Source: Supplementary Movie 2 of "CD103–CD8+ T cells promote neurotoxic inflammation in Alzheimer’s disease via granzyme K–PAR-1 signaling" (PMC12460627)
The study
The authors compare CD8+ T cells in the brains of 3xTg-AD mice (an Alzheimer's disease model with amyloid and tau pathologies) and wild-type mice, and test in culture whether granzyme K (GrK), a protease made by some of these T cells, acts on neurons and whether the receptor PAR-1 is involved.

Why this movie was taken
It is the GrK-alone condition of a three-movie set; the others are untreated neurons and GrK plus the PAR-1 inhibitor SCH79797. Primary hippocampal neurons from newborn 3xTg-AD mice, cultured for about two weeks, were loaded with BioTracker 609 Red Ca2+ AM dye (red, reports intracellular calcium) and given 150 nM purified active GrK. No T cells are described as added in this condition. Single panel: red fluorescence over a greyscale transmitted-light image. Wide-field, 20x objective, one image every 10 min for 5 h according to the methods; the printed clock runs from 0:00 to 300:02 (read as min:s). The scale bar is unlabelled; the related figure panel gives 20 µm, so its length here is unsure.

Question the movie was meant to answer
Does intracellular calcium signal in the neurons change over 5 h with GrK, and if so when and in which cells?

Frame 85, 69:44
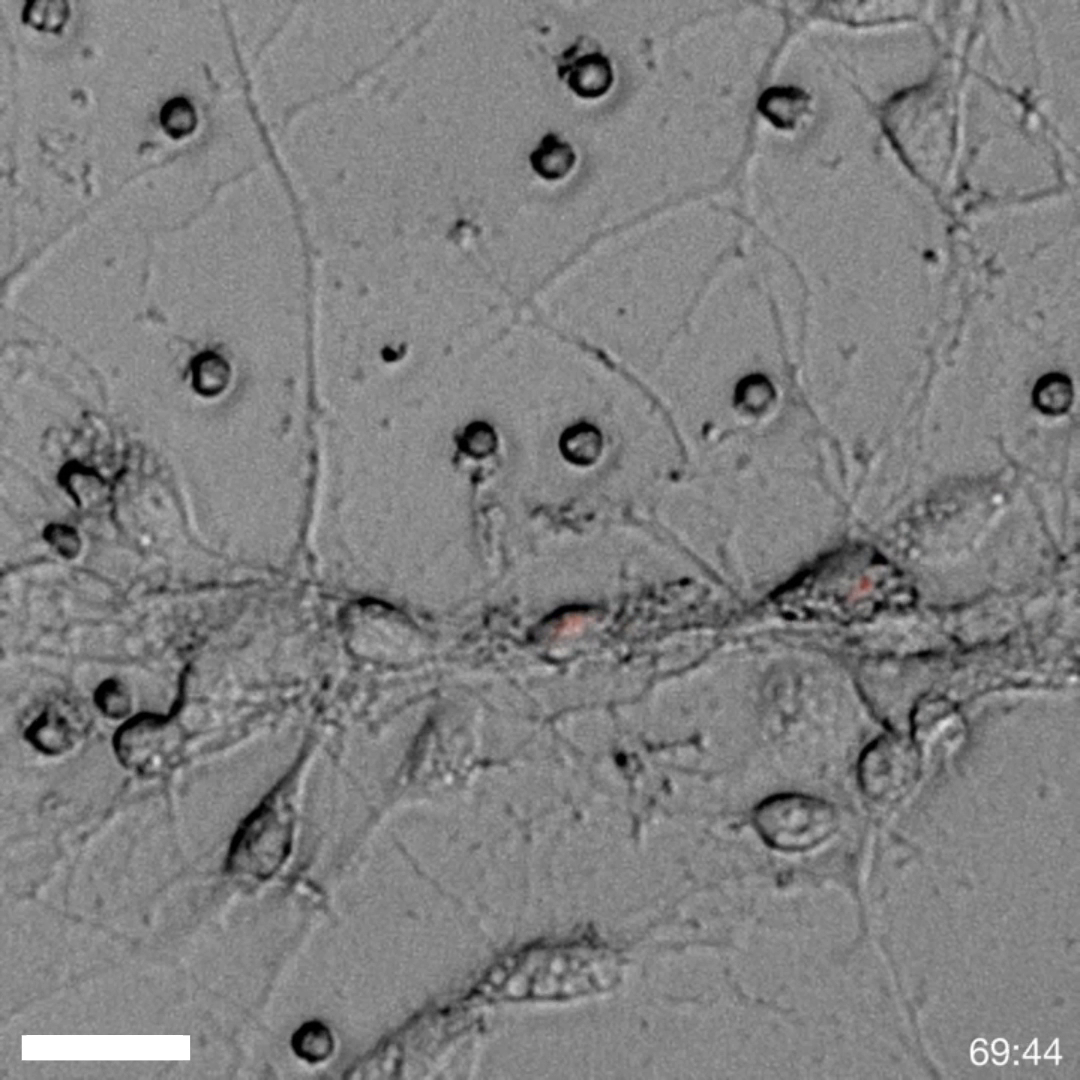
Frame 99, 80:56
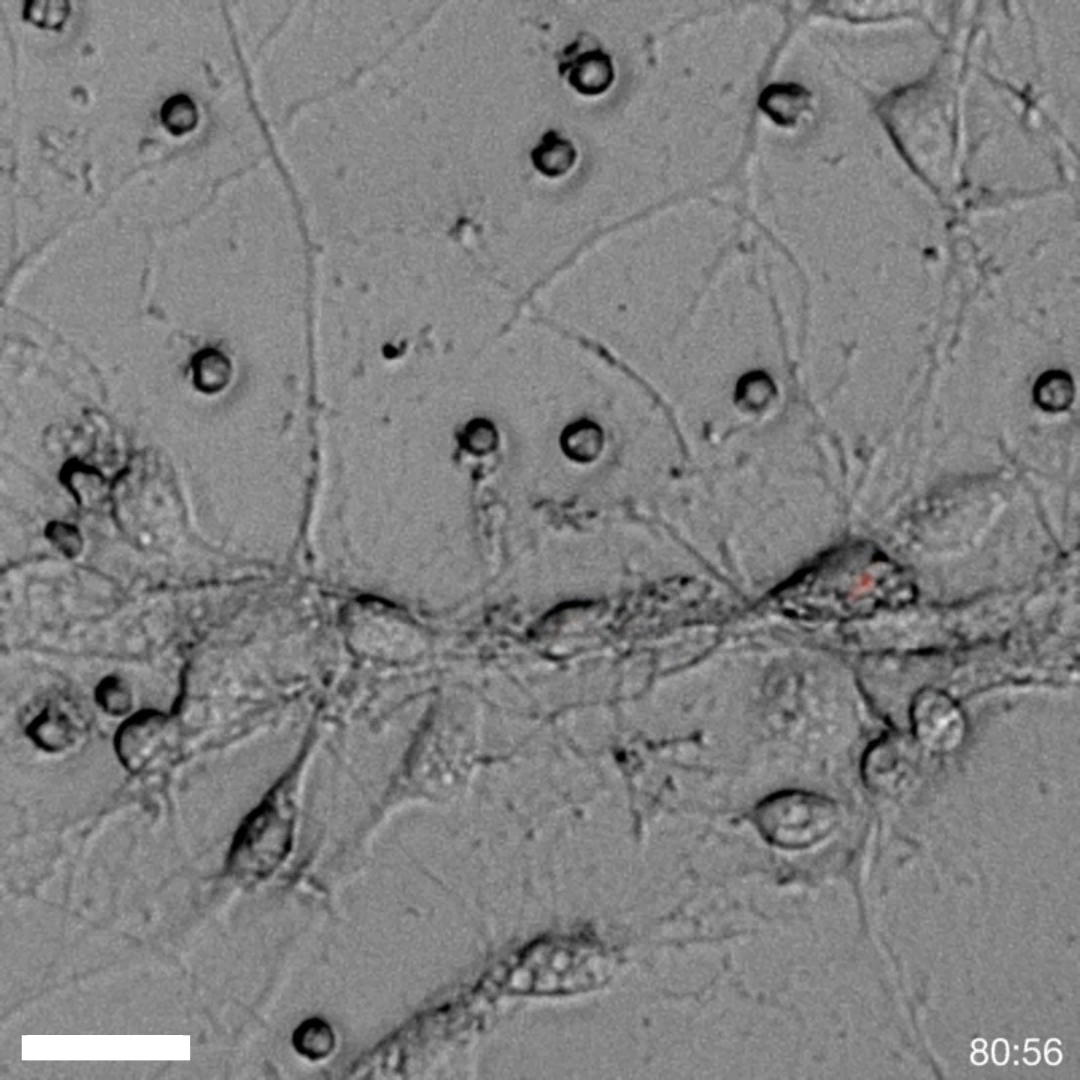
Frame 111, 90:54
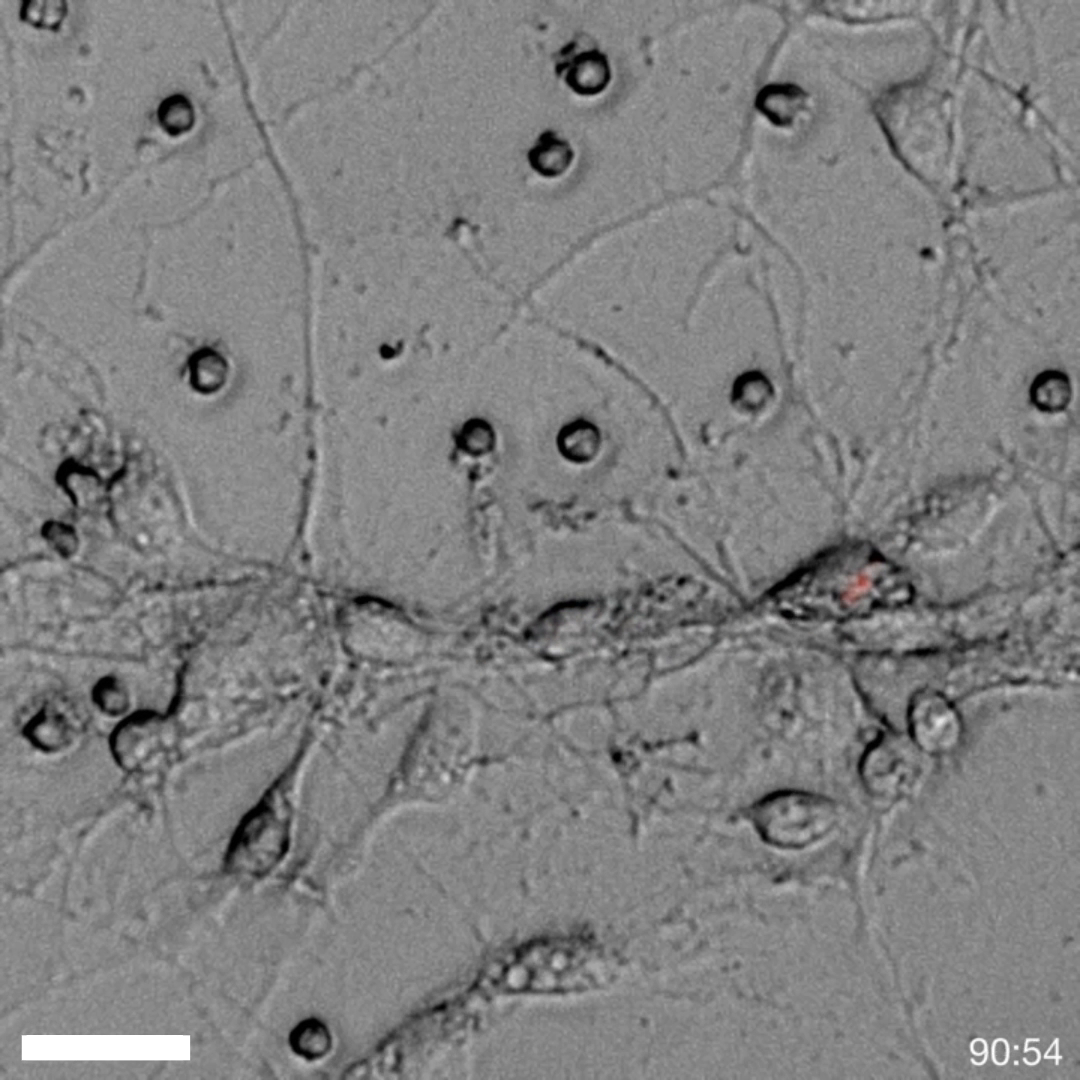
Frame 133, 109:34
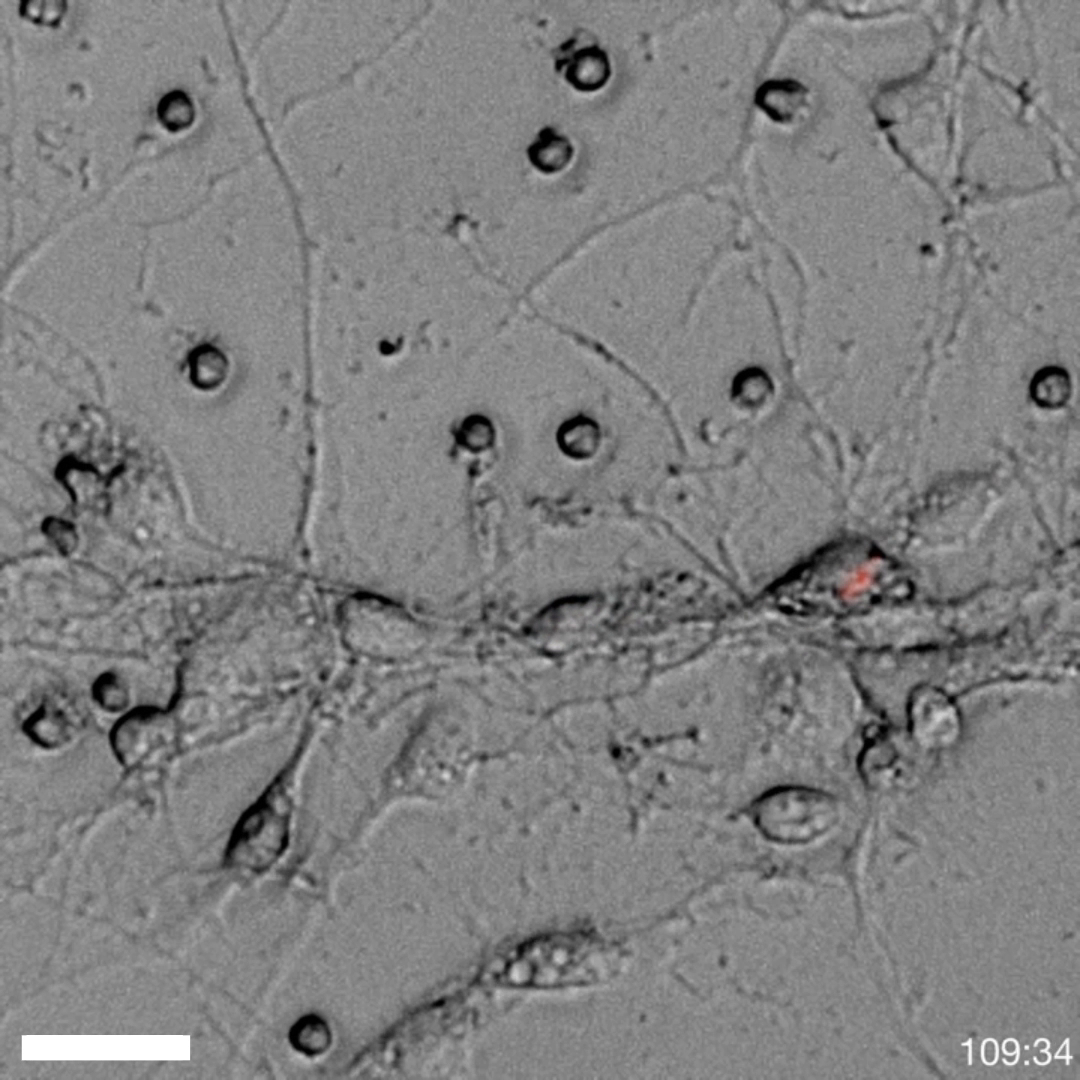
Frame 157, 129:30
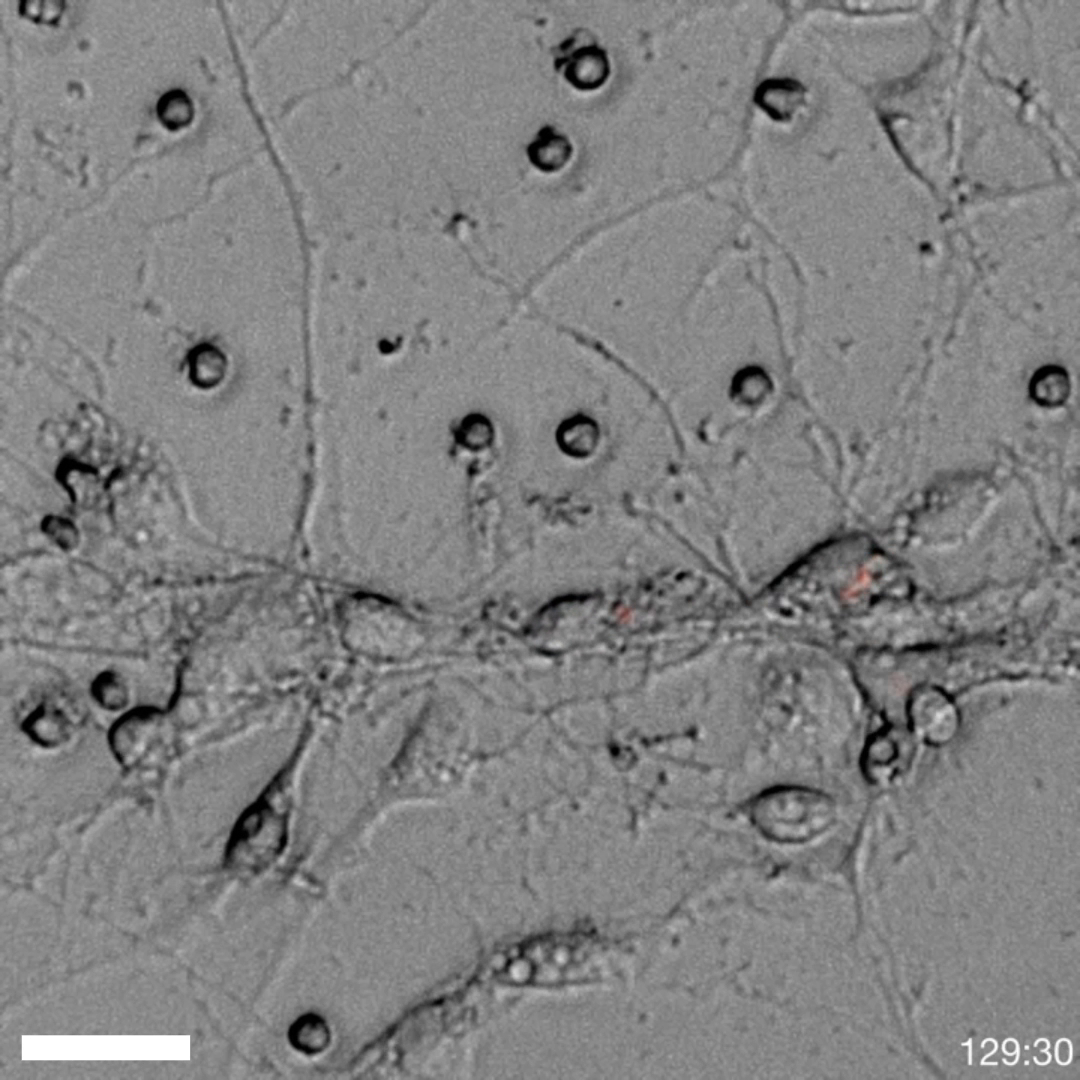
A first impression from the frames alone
The later sustained rise starts where a faint streak lit during the earlier reversible transient. Frames: near 51-52 min the oval soma fills with signal and a faint separate streak lights in the adjoining granular stretch. The oval soma clears by about 91 min. Near 111-121 min a spot appears at about the same place as the streak, grows into the bright cluster, and signal then re-enters the oval soma, which does not clear before the end. The first event filled the oval soma; the second spread from the granular stretch toward it. Inference: the first event may have left a persistent weak point, such as loaded mitochondria or depleted ER, that later seeds failed clearance. It resembles delayed calcium deregulation, known from glutamate-stressed neurons, where an early recovered rise is followed by a late one that is not cleared. The early transient may also be unrelated spontaneous activity.

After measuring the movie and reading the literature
Lasting calcium rise starts at a previously lit spot
In one cell of a neuron culture given granzyme K, a cell body and a small nearby spot lit up briefly, and an hour later a lasting calcium-dye rise began at that same small spot; the match is real, but one cell filmed every 10 minutes cannot tell a damaged 'weak point' from a spot that simply shows first.

Limits first. This is one case in one movie. No marker tells whether the oval body and the granular stretch are one cell, and nothing reports mitochondria or ER, so cause is untested.

What is seen. The movie holds 31 images, one per 10 min. At 50 min an oval body on the bundle fills (red excess 78) and a faint spot about 55 px away lights with it (18.5). The body is dark by 90 min. After registration, the seed of the lasting rise at 110-130 min lies 1-2 px from that spot. It grows, and the oval refills from 140 min and does not clear. Threshold crossing runs outward, from 111 min at the seed to 134-144 min in the oval; a front inside the oval is not resolved.

What it means. The two regions were driven separately: at 50 min the oval was four times brighter, at 130 min it was dark while the spot was bright. The strong early load was therefore not where the later rise began, which is awkward for a weak point made by that load. The only other cell lit early has its lasting peak 20-28 px from its first spot, and 2 of 7 boxed cells load with no earlier fall.

A plainer account is that one dye-rich or thick place always crosses the display floor first. The spot is bright for its region at all times. But the support is modest. First-lit pixels beat the random-patch median in 13 of 14 cells across three movies, yet only 2 of 14 do so at the 5% level, and the spot itself is not exceptional at 160-200 and 300 min. After falls, the peak returned within 5 px in 5 of 10 and moved 6.7-43 px in the other 5. I therefore give this account 45%, not more; rank cannot separate it from a weak point.

Controls. Falls occur in 5 of 7 boxed cells here and 0 of 8 in the untreated and inhibitor movies, with one field each: a lead, not an effect.

Print. The paper plots field-level positive area only (Fig. 4, Fig. 9, Supp. Fig. 4d), and Fig. 4g skips the transient. A recovered rise followed by lasting loss is known in glutamate-treated neurons. What remains new is only the re-used start site, once.

Verdict. Observation confirmed; the weak-point reading is neither shown nor excluded. Raw ratiometric data at seconds scale with a membrane marker would decide.

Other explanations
1. Weak point left by the first event (mitochondria, ER), about 12%. For: 1-2 px match and outward order in 1 of 1 case. Against: the strong early load was in the soma, not at the streak. The one other cell lit early (right-hand cell, from 0 min at (861,574)) has its later lasting peak at (852,592) then (876,598), about 20-28 px away. Cells without an early transient also load: topR and the top-left cluster, 2 of 7 boxed cells, show no fall.
2. Delayed calcium deregulation in the ordinary sense, without a site memory, about 18%. For: recovered rise then uncleared rise in the soma trace. Against: no known trigger at 50 min, no death or mitochondrial measure, and several cells fall and recover more than once.
3. Two adjacent cells or compartments with unrelated events and a coincident site, about 20%. For: soma and stretch are decoupled and a waist lies between them. Against: the streak lights in the same single image as the soma, and chance overlap is about 1-4% if all places are equal.
4. Optical spill or codec artefact, about 5%. Against: a dark gap separates streak and soma, and the control spot reads 0.
The oval may be a nucleus with the stretch its cytoplasm; not testable here.

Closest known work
Nearest opened: PMC9313431. Rat cortical neurons given glutamate undergo delayed calcium deregulation even after resting calcium is restored; recovery after deregulation was rare (3 cells, only with MG132). Same: early rise, recovery, later loss. Differs: defined trigger, many cells, mitochondrial readout. Left as new: the later rise beginning within 2 px of an earlier lit spot, in one GrK-treated case.
PMC9795003 (opened): calcium rises start in dendrites and reach the nucleus last in hippocampal neurons; same regional order idea, but fast evoked responses.
PMC9321427 (opened): GzmK cleaves PAR1 and PAR2 without a classical calcium flux via PAR2; mechanism background only.
PMC3128063, PMC3430617, PMC5488439: search results only, not opened; granzymes and PAR-1.
Source PMC12460627 (opened): field-level area only.

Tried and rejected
Drift or focus as cause. Codec residue as proof that the streak never went out: not claimed. Single gain map for soma and stretch: rejected. Half-rise times as proof of a front: dropped, saturation. My own '14 of 15 cells above the 70th percentile' as proof of fixed first spots: weakened by the random-patch null, 2 of 14 below 5%. My own selection of cells re-lighting in place: full count is 5 of 10 falls. First registered crop cut off the soma, redone. Lower-right box touched its edge, not used. Top-left cluster had no usable null.

